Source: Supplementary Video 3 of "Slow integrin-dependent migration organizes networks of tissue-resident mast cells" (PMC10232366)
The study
The authors grow mast cells from mouse bone marrow and also examine mast cells in mouse ear skin. They remove talin-1, a protein that binds the inner ends of integrin adhesion receptors, is needed for their activation and couples them to actin, and ask what integrins do in these cells.

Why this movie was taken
It tests cells in a confined space, where some cell types can switch from adhesion-dependent to adhesion-free movement. Cells lie between an agarose layer and culture plastic coated with fibronectin. They were pre-treated with anti-DNP IgE, and imaging began after about 4 h of incubation under the agarose. Left panel: wild-type (WT) littermate control cells. Right panel: cells lacking talin-1 (Tln1−/−). Phase contrast brightfield, no fluorescent marker. The printed clock (h:min:s) runs from 0:00:00 to 14:00:00. No scale bar is seen in the frames supplied.

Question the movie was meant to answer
How do the shape and behaviour of mast cells with and without talin-1 compare in this confined space over 14 h?

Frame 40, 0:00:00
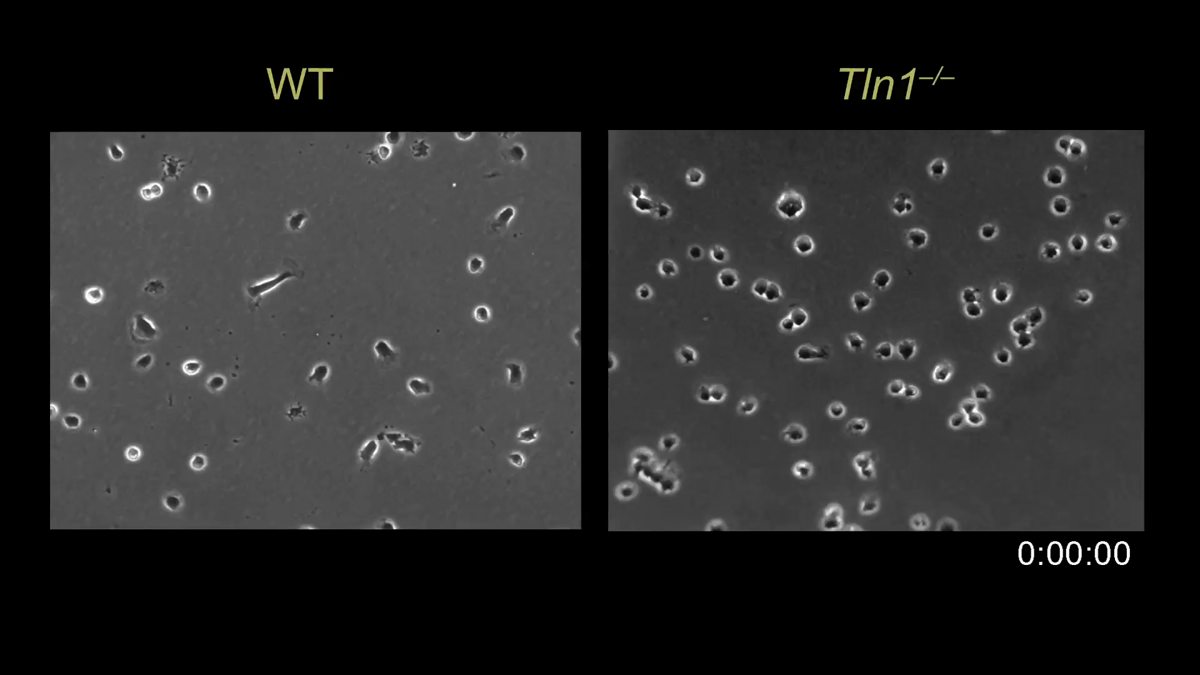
Mast cells are slow, tissue-resident immune cells, and here they sit squeezed between agarose and a fibronectin-coated floor. Their integrins can bind fibronectin; talin-1 switches those receptors on from inside and ties them to actin, so that actin polymerising at the edge can spread the cell and contraction can pull against the substrate. Without talin-1 that grip should largely fail. Confinement offers a possible way round it: dendritic cells, for example, can move without integrins when squeezed, using actin flow and friction against the walls. The movie asks whether mast cells can do the same. The IgE loads their Fc receptors without any stated antigen, but it may not be neutral: one anti-DNP IgE, SPE-7, makes mast cells adhere to fibronectin, migrate and even degranulate without antigen (PMC4402612). The clone used here is not stated, so IgE is a possible stimulus for the adhesion seen.

After about 4 h under agarose, the wild-type cells are mixed. One is stretched with thin, flat extensions at both ends, another has spread a thin lamella around its thicker body, and several are slightly elongated; others remain round and bright-edged. A few dark, ragged cells may be flattened or dying. Almost all talin-1-deficient cells are round and compact, singly or in small clumps, though one is elongated, so roundness is not absolute. This fits lost integrin-based spreading, but one frame cannot show whether either population migrates.

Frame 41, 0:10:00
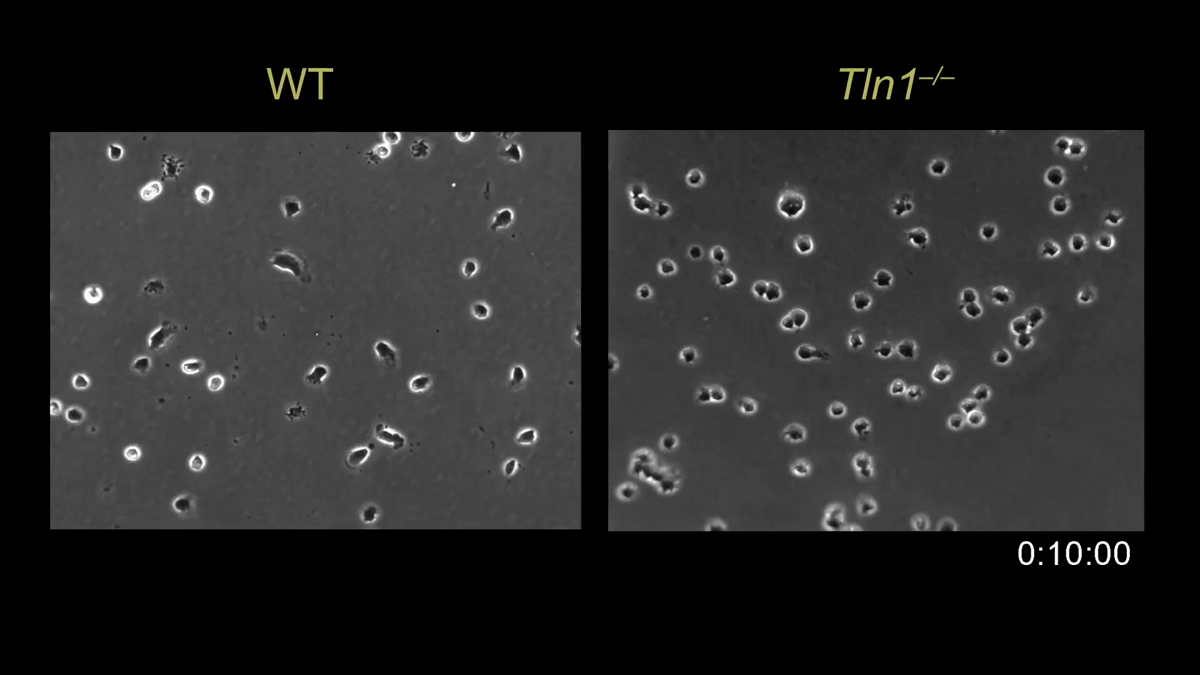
The wild-type cells are already crawling, so the grip inferred from their shapes now shows as movement. In ten minutes the stretched cell has pulled in its long body and become a crescent, with a thin lamella along its convex side and a trailing extension at one end. This fits actin pushing the front outward on integrin anchors while myosin contraction retracts the rear, though those molecules are not visible here. A ragged piece much smaller than a cell now lies about one body width from where this cell's lower, frilled end had been held. The piece was absent before, so it is probably part of an anchored foot torn off as the rear withdrew. A nearby spread cell has lengthened, and several others have shifted by about a body length or reshaped, while some round ones barely moved. Most ragged dark cells have stayed put and kept their outlines, which makes death or inactivity more likely than active spreading.

The talin-1-deficient cells hold almost the same positions, including the elongated one. Small changes in their outlines suggest that some have an active cortex, but it produces little displacement. So far, confinement has not rescued their movement, though ten minutes is too short to rule out slow migration.

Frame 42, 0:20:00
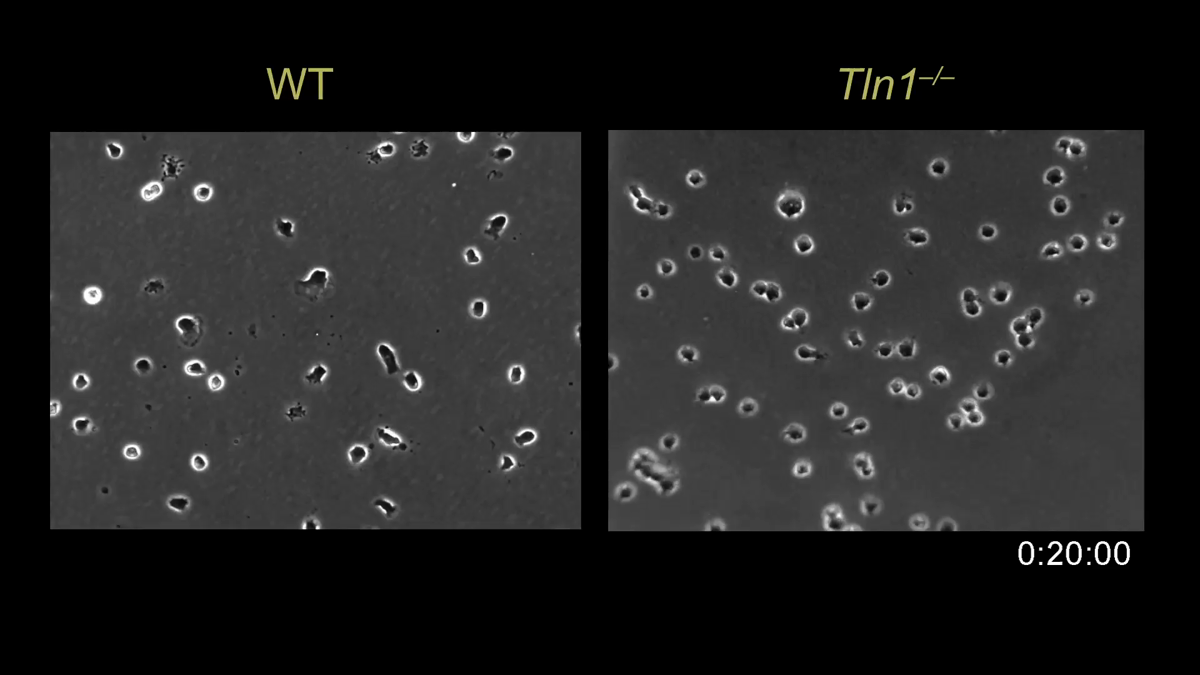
Wild-type cells keep crawling, and they repeatedly rebuild their fronts rather than holding one fixed polarity. The former crescent has moved more than a round cell's width and gathered its thick body on one side of a broad, thin lamella. It travelled toward the extension I called trailing, so that was more likely a protrusion at its new front. A second spread cell has shortened, shifted and opened a similar flat sheet. Such sheets fit branched actin pushing the membrane out while integrin–talin links hold it to fibronectin, although neither is visible here. Another cell has lengthened without travelling far, and several compact cells have only reshaped, so motility is uneven.

The talin-1-deficient cells again stay almost in place. One near the middle has extended a short, narrow process, and the elongated cell keeps its tail, so talin-1 loss has not abolished shape change. What they lack so far is broad spreading and net movement, probably because cortical forces gain little traction.

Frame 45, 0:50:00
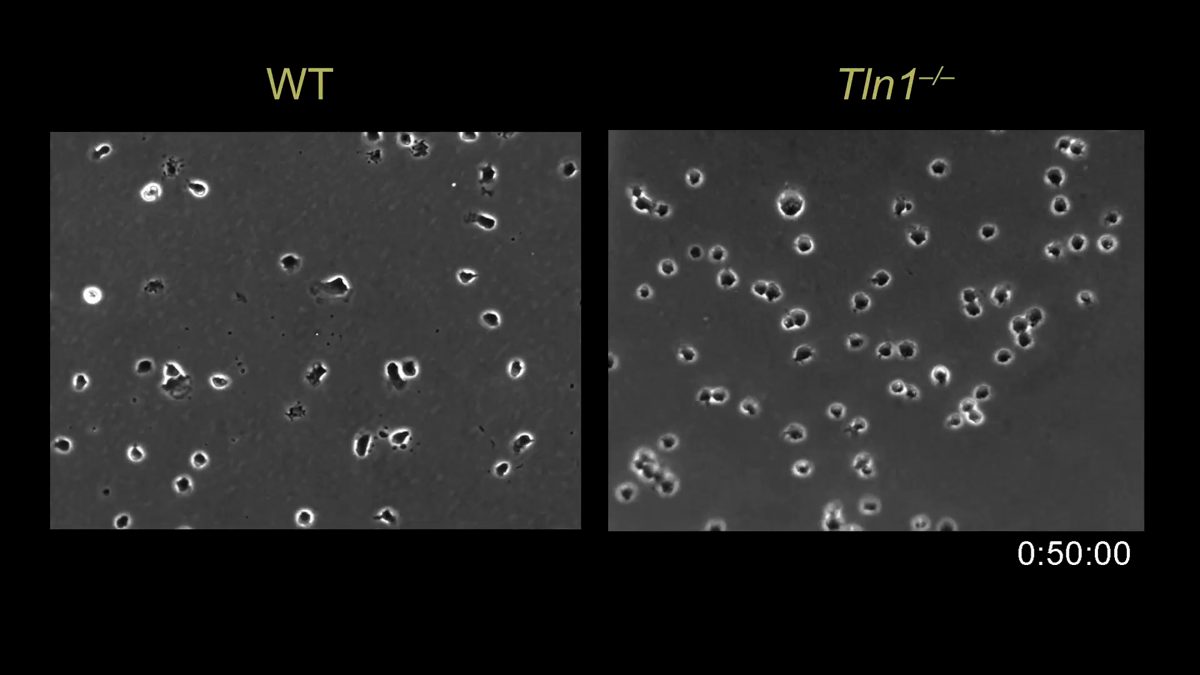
Wild-type cells convert their grip into travel with very different efficiency, depending on whether they keep one front. The second spread cell sends its lamella sideways, stretches into a narrow body with a thin tail, then crawls past a compact neighbour and re-spreads beyond it, some two to three round-cell widths from its start. The former crescent moves its lamella from one flank to the opposite one and then to a third side, so it gains little net distance. Polarity is probably being reset by shifting actin assembly. Dark specks left beside one shortened cell could be membrane torn off its rear, but debris is possible.

The elongated talin-1-deficient cell draws in its tail while its body stays put, so contraction seems to work without talin-1. The cell with the narrow process withdraws it by 0:30, but puts out new short, ragged processes and still has some at 0:50. Its protrusions thus form and collapse within ten to twenty minutes and carry the body nowhere. The other cells hold position over these 30 minutes, strengthening the view that traction, rather than cortical activity, is missing.

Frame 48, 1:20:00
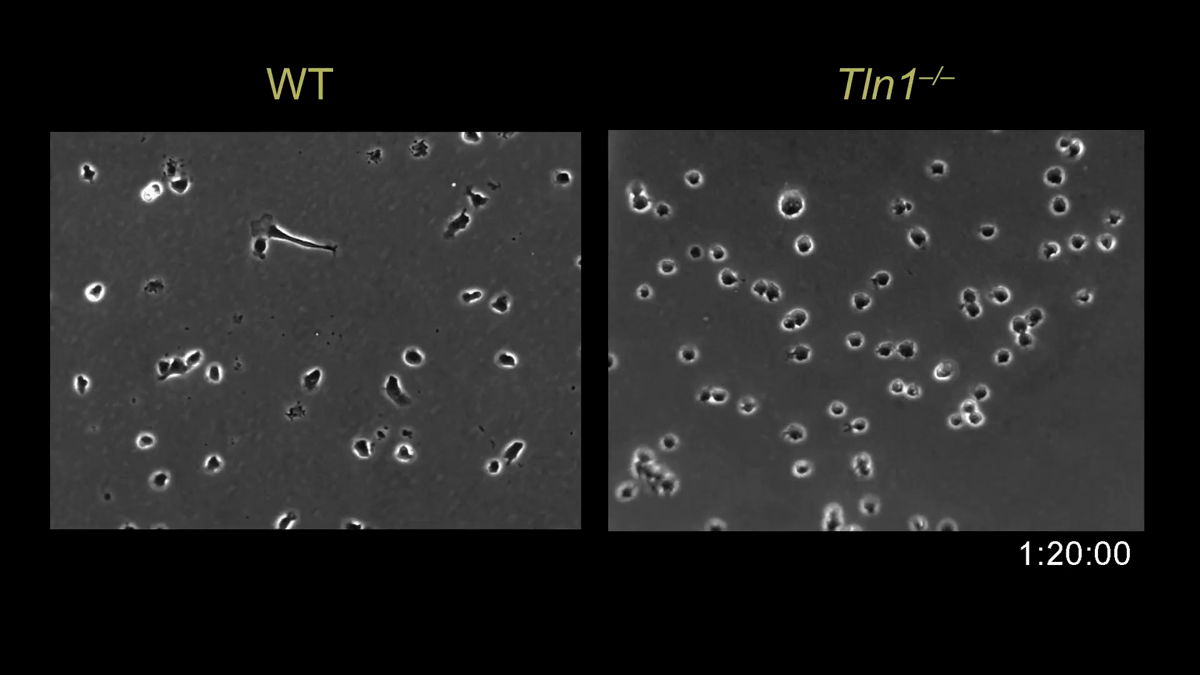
Wild-type cells now show how strongly they grip the floor: the former crescent stretches to about five round-cell widths instead of sliding free. By 1:00 it has crept back against a compact neighbour, then extends in opposite directions. By 1:10 both ends have spread; by 1:20 one is a broad lamella and the other a thin, still-anchored process. Two adhesive fronts are probably in a tug-of-war, with myosin tension thinning the cell between them; alternatively, the thin end may simply be failing to detach. The second spread cell, which had re-spread beyond its own compact neighbour, loses its broad sheet and becomes narrow among its neighbours, while a spiky cell smooths into an oval. The small ragged piece also shifts and changes shape between frames, which suggests a shed fragment that still has working actin.

The talin-1-deficient cells stay in place, with only small outline changes and no comparable stretching. Without strong anchors, cortical contraction would have little to pull against.

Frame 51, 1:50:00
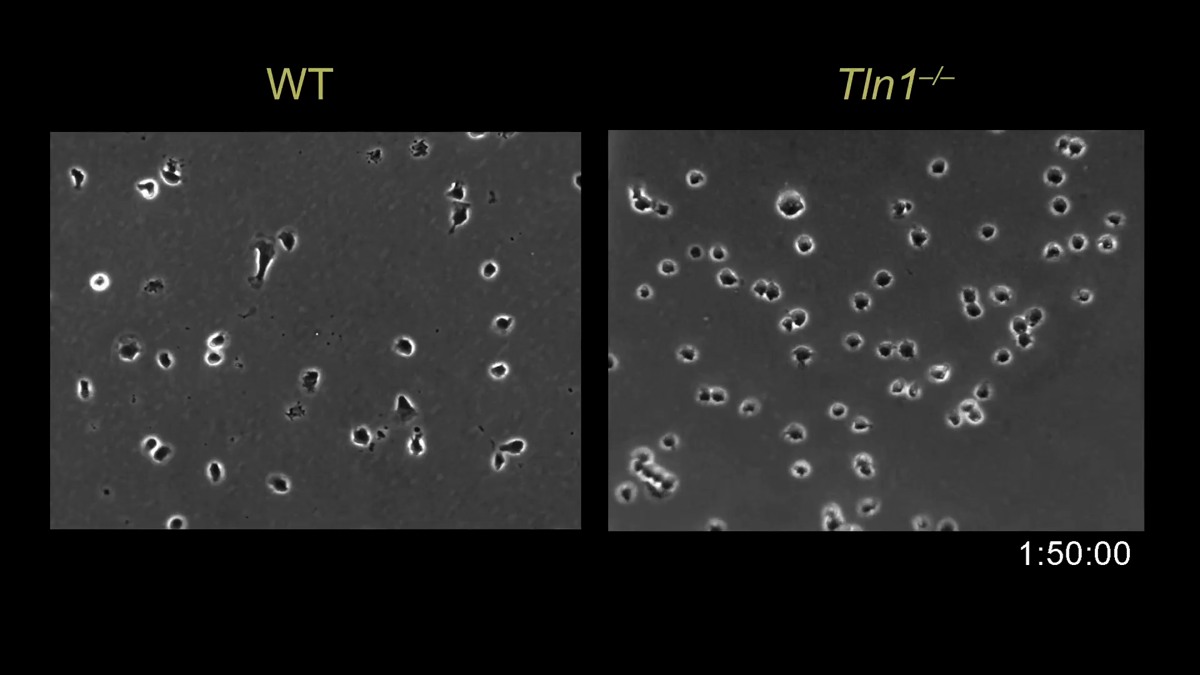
Wild-type cells now complete the adhesion cycle, releasing old anchors and building new ones elsewhere. Within ten minutes the greatly stretched cell frees its thin end and gathers on the lamella side, so the broad front won. It then spreads a sheet around its body and by 1:50 has stretched again along a new axis. Myosin tension probably broke the weaker anchors; either explanation I offered for that thin end remains possible.

The second spread cell re-opens a lamella that changes sides, then surrounds much of its body as its cluster breaks up. One neighbour pairs with a different cell, while two compact cells elsewhere come together, so contacts here are mostly transient. Another cell crawls in from the edge by about two cell widths, showing that compact cells can travel too. The small fragment keeps reshaping, consistent with residual actin activity, though passive drift could contribute.

The talin-1-deficient cells and their clumps stay nearly in place, with only small shifts and outline changes. Confinement still gives them no effective substitute for integrin traction.

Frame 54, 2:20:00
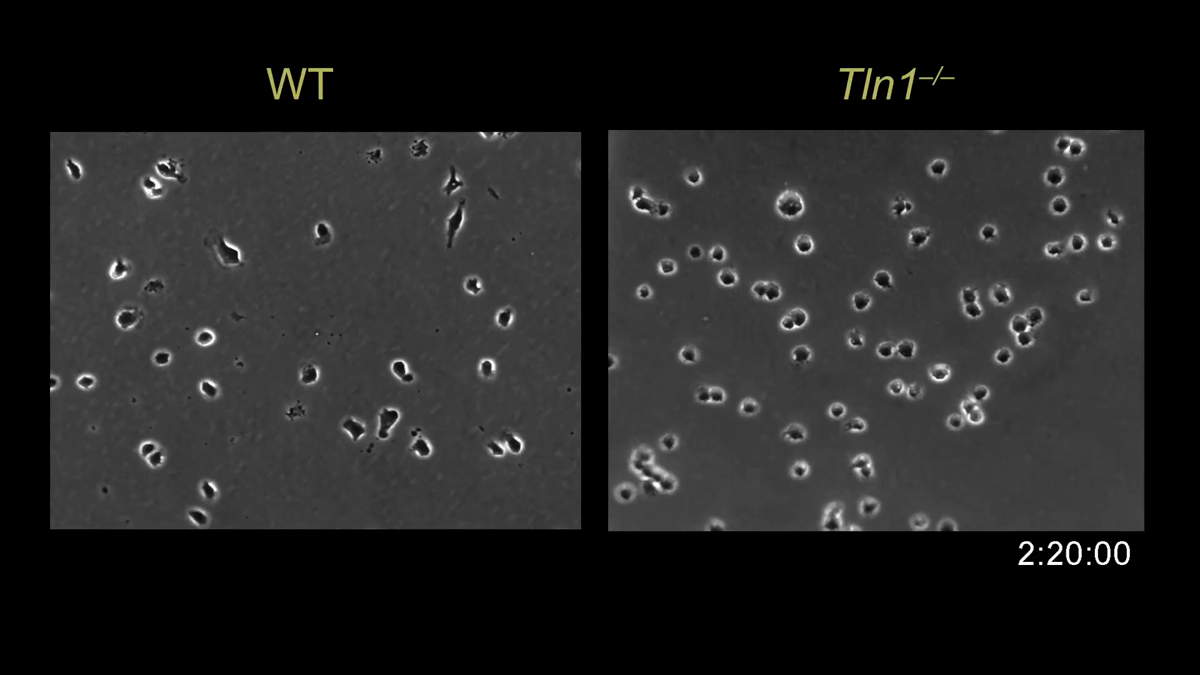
Wild-type cells switch reversibly between a compact and a gripping state, so a round shape here need not mean an inactive cell. A very round, phase-bright cell flattens within ten minutes, puts out a thin rim and shifts about a body width, probably by engaging fibronectin. A spread cell below it crawls further, its lamella changing sides again.

The strongly stretched cell first gathers beside its compact neighbour as a broad sheet. The two then leave in opposite directions and end several cell widths apart. Two other compact pairs also separate, and one re-forms by 2:20, so mast cells here make brief contacts with little lasting cell–cell adhesion. Near the upper edge, a paired cell stretches into a tapered spindle, suggesting it is pulling between anchored ends.

The talin-1-deficient cells keep their positions and their neighbours. A few outlines roughen or lengthen slightly. Their persistent clumps may reflect an inability to crawl apart rather than stronger cohesion.

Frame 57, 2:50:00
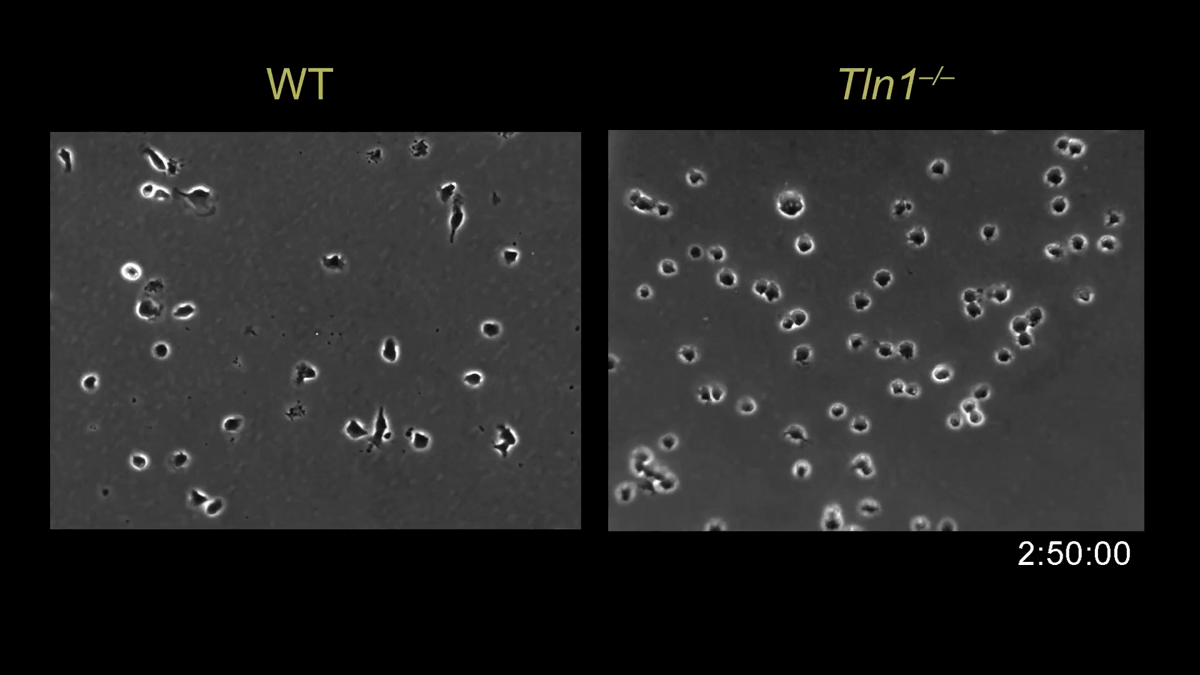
Wild-type cells keep switching their front from one flank to another, so strong grip again outstrips steady direction. The strongly spread cell crawls toward a compact pair with its lamella on the far flank, stretches out by 2:40, and by 2:50 has re-formed the sheet on the opposite side, leaving a thin process pointing at the pair. Actin assembly was probably re-sited while one old anchor persisted. Another cell alternates between round and elongated, ending very phase-bright beside a ragged cell, so the gripping state reverses within ten minutes. One compact pair parts, touches and parts again.

The small fragment travels about its own length while changing shape, as neighbouring specks stay fixed. That weakens my passive-drift alternative and favours residual actin activity and adhesion.

Talin-1-deficient cells stay in place. One retracts a short extension and another sharpens a small point, without displacement, so their cortex remains active but without effective traction.

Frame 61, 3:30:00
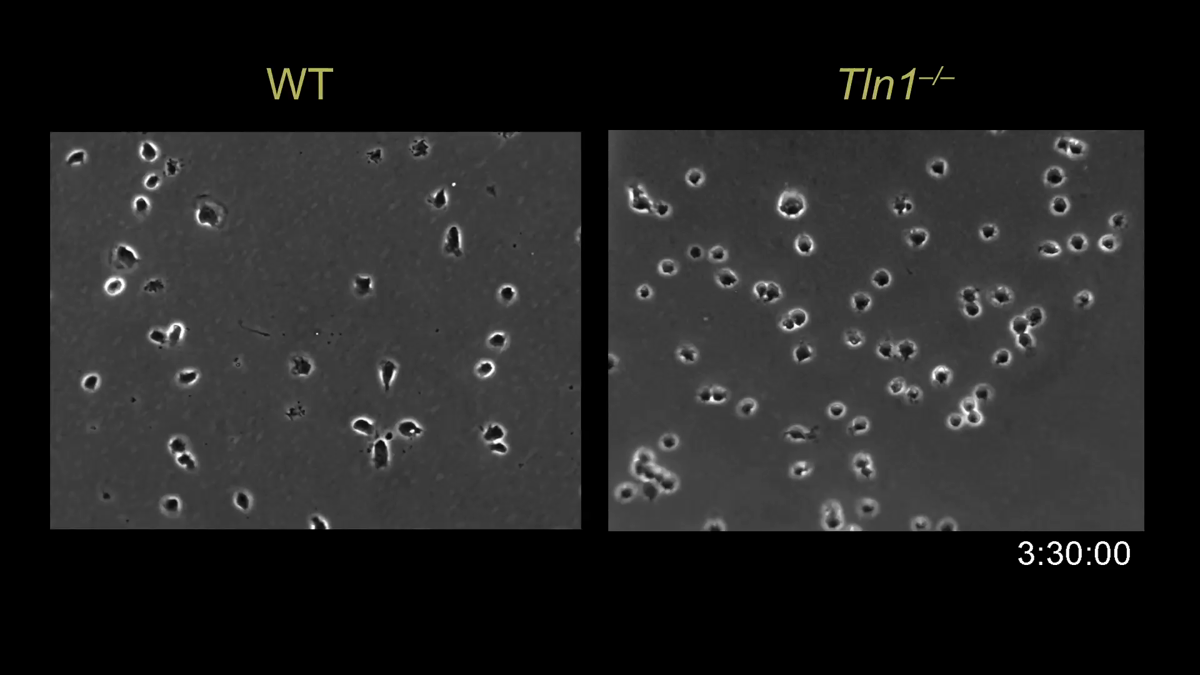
Some wild-type cells now show sustained travel without a broad lamella. One compact cell crawls about three to four cell widths, mostly in one direction, so efficient movement may need a stable front more than a large spread area. The heavily spread cell near the upper pair does the opposite: it lets go of its old contact, stretches, then by 3:30 spreads a sheet around its body with less net gain. Another spread cell elongates, slips past a ragged neighbour and re-spreads beyond it; that neighbour stays fixed, again favouring an inactive or dead cell. Lower down, a compact pair splits and one partner moves to another cell, so contacts remain exchangeable.

The small fragment draws out into a thread longer than a cell while nearby specks stay put, which suggests tension between anchored ends, though external pulling is possible.

The talin-1-deficient cells and clumps hold position. One lengthens to roughly two cell widths by 3:30 without travelling, so some elongation is possible without talin-1, but effective traction still seems to be missing.

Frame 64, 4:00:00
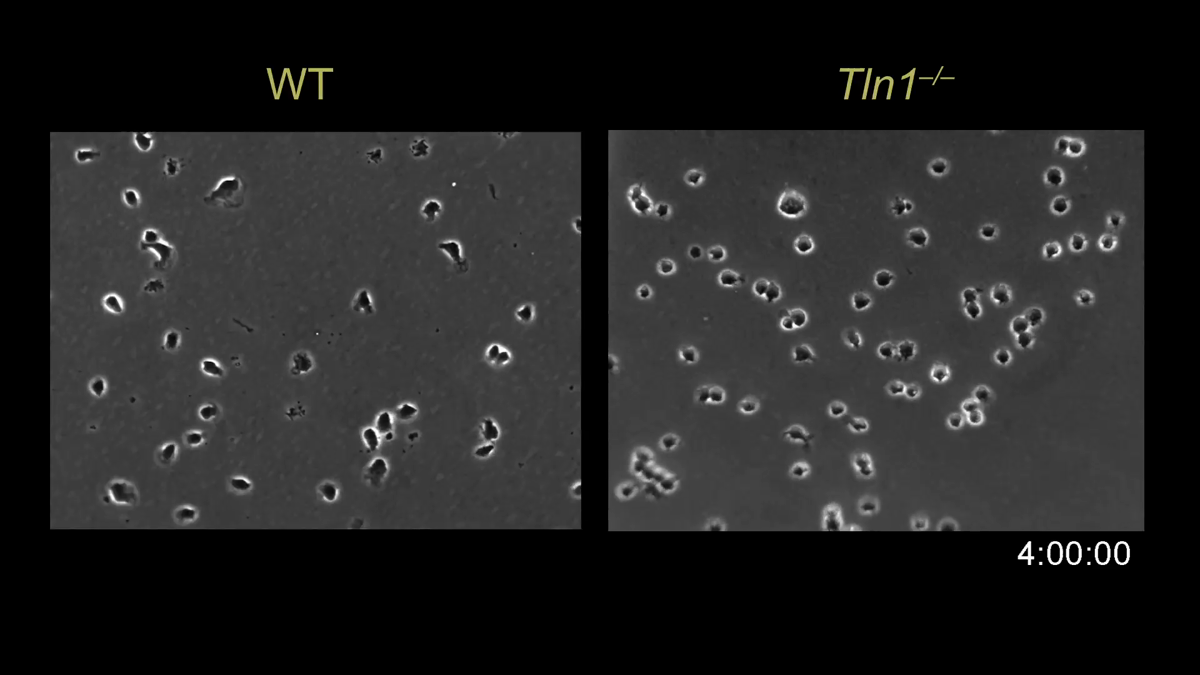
Wild-type cells may be re-aiming their fronts when they bump into neighbours. The heavily spread cell crawls up to a stationary ragged cell, touches it by 3:50 with its lamella already extended away, and by 4:00 has left, keeping its broad sheet on the far side. The second spread cell opens a sheet, then bends into a crescent as a compact cell meets it, its lamella again facing away from the contact. This resembles contact inhibition of locomotion in other cell types, but these cells also switch fronts without contact, so it may be coincidence. A very bright, round cell becomes angular and moves off, so rounding is again reversible.

The fragment shortens, gathers into a speck by 3:50 and re-extends by 4:00. This favours its own actin and contractility over my external-pulling alternative.

Talin-1-deficient cells stay put. The one that had lengthened pulls in much of its length, leaving a tail, and another elongated cell rounds up, so their contractility persists without producing travel.

